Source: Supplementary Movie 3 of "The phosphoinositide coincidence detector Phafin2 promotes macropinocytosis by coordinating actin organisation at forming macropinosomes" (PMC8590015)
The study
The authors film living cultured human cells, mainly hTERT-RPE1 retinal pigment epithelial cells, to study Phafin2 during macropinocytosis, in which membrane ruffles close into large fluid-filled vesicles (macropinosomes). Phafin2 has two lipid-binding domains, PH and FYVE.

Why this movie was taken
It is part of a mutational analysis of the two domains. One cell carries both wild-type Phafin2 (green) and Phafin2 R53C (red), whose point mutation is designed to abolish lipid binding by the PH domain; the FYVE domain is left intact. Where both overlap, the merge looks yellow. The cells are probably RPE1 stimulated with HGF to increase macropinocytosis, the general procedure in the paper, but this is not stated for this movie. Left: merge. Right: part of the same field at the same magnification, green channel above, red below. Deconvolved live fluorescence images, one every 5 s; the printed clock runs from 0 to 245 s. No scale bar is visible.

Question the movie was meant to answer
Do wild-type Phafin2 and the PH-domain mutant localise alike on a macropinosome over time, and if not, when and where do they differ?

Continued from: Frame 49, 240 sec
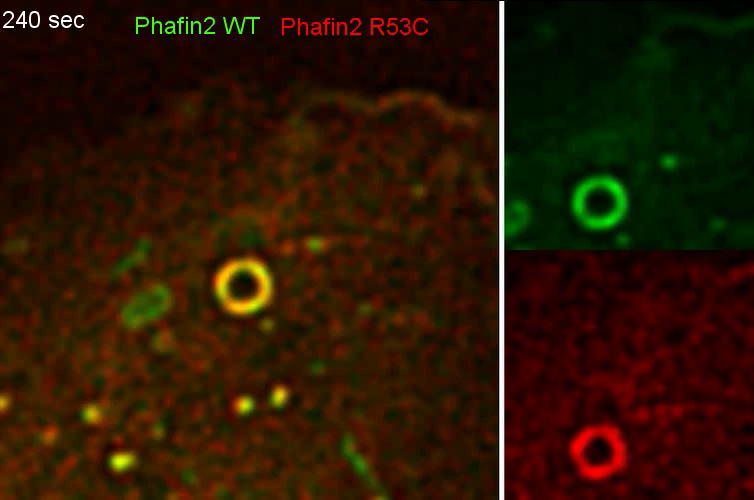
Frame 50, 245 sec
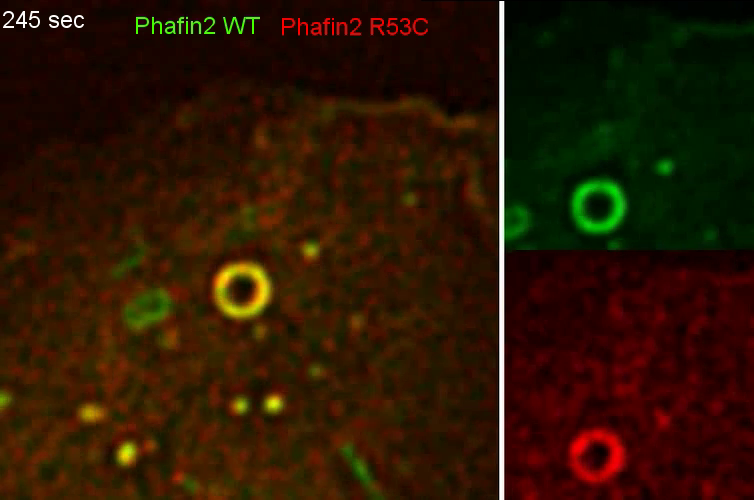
The second vesicle now looks more convincingly like a young macropinosome in the PH-dependent first phase. Its wild-type Phafin2 coat resolves into a clearer, pinched rim around a darker interior at 245 s, and R53C still forms no rim. That resembles the first vesicle at the start, a squeezed membrane on which the FYVE domain alone cannot hold the mutant, although a slight focus change could also sharpen the rim. The movie ends before R53C could show whether this vesicle reaches the second phase. The nearby wild-type streak dims and stays separate, so its link to the vesicle remains unproven.

The first macropinosome keeps both proteins around its circular membrane, with no visible fusion. Across the movie, then, the two proteins differ during the brief early phase, when recruitment needs an intact PH domain, and largely agree from about 75 s, when the FYVE domain probably holds both on PI3P. From other work the early phase needs the FYVE domain too, with PH reading PI4P alongside PI3P (PMC10178739), so the switch is from two contacts to one sufficing. The complete sequence was followed in only one vesicle, and neither PI3P, PI4P nor actin was imaged.

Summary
Macropinosomes form when ruffles seal around fluid; they then pass the cortical actin and mature as their phosphoinositides change. This cell shows one vesicle binding Phafin2 in two phases. At 0 s the young, buckled macropinosome near the margin carries wild-type Phafin2 but no detectable R53C. By 20 s about half the coat has gathered in a corner cap with the total unchanged; by about 30 s the rest of the rim has left, and between 45 and 50 s the cap goes too. The squeezed vesicle reopens. A weak wild-type rim is nearly continuous by 60 s, R53C patches recur from 55 s after one at 45 s, and both proteins surround a nearly round vesicle by 75 s. Both rims then grow about two- to threefold and stay to 245 s as it drifts inward. In other work the first phase needs PH and FYVE together, reading PI4P and PI3P; the second needs only FYVE (PMC10178739). Nearby, weak wild-type outlines appear around 135 to 140 s and vanish, a narrow wild-type outline flattens to a streak (185 to 215 s), and a second squeezed vesicle with wild-type alone appears at 235 to 245 s. Ruffles come and go without visible closure.

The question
The two proteins do not localise alike throughout. They differ on the young, deformed vesicle: wild-type Phafin2 forms the rim and cap from 0 to about 45 s, while R53C does not (0 s frame). They largely agree from 75 s to the end (75, 140, 185 and 245 s), so an intact PH domain is needed for early recruitment but not for the later phase. The 245 s frame shows both states in one cell. The movie answers clearly for this vesicle but only partly in general: sealing was not filmed, only one complete sequence was followed, and R53C noise could hide weak binding or exaggerate its lag. Wild-type protein might help retain R53C by dimerising, although purified Phafin2 is a monomer (PMC5368057).

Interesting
First, the early coat concentrates into a corner cap (10 to 20 s) before the rest is lost (20 to 30 s), and the cap then vanishes within 5 s without an equal gain in the rim. It could be a last lipid domain or membrane folded by actin. I am sure of the order, not of its cause; filming a PI4P probe, a membrane dye and actin in 3D would separate these.

Second, the vesicle reopens and rounds (50 to 75 s) as the second phase begins. Release from actin might permit PI3P build-up, or the two may merely coincide. The timing is clear in one vesicle, the link speculative. Test it with actin and PI3P probes, acute actin disruption and VPS34 inhibition; with the VPS34 inhibitor SAR405, the paper reports the first phase remains and the second is lost.

Third, two streaks carry wild-type Phafin2 but no R53C above the cytoplasm, although ordinary ruffles carry both. One near the margin is a flattened, two-sided outline at 185 to 205 s; the other, deep in the cell, lengthens from about 215 to 245 s and is forked for part of that time. They could be squeezed young macropinosomes seen edge-on, tubules or folds, so PH-dependent binding may not be confined to round vesicles at the margin. I am confident of the selectivity, not of the identity; fast volumetric imaging with fluid dextran and swapped fluorophores would test it.

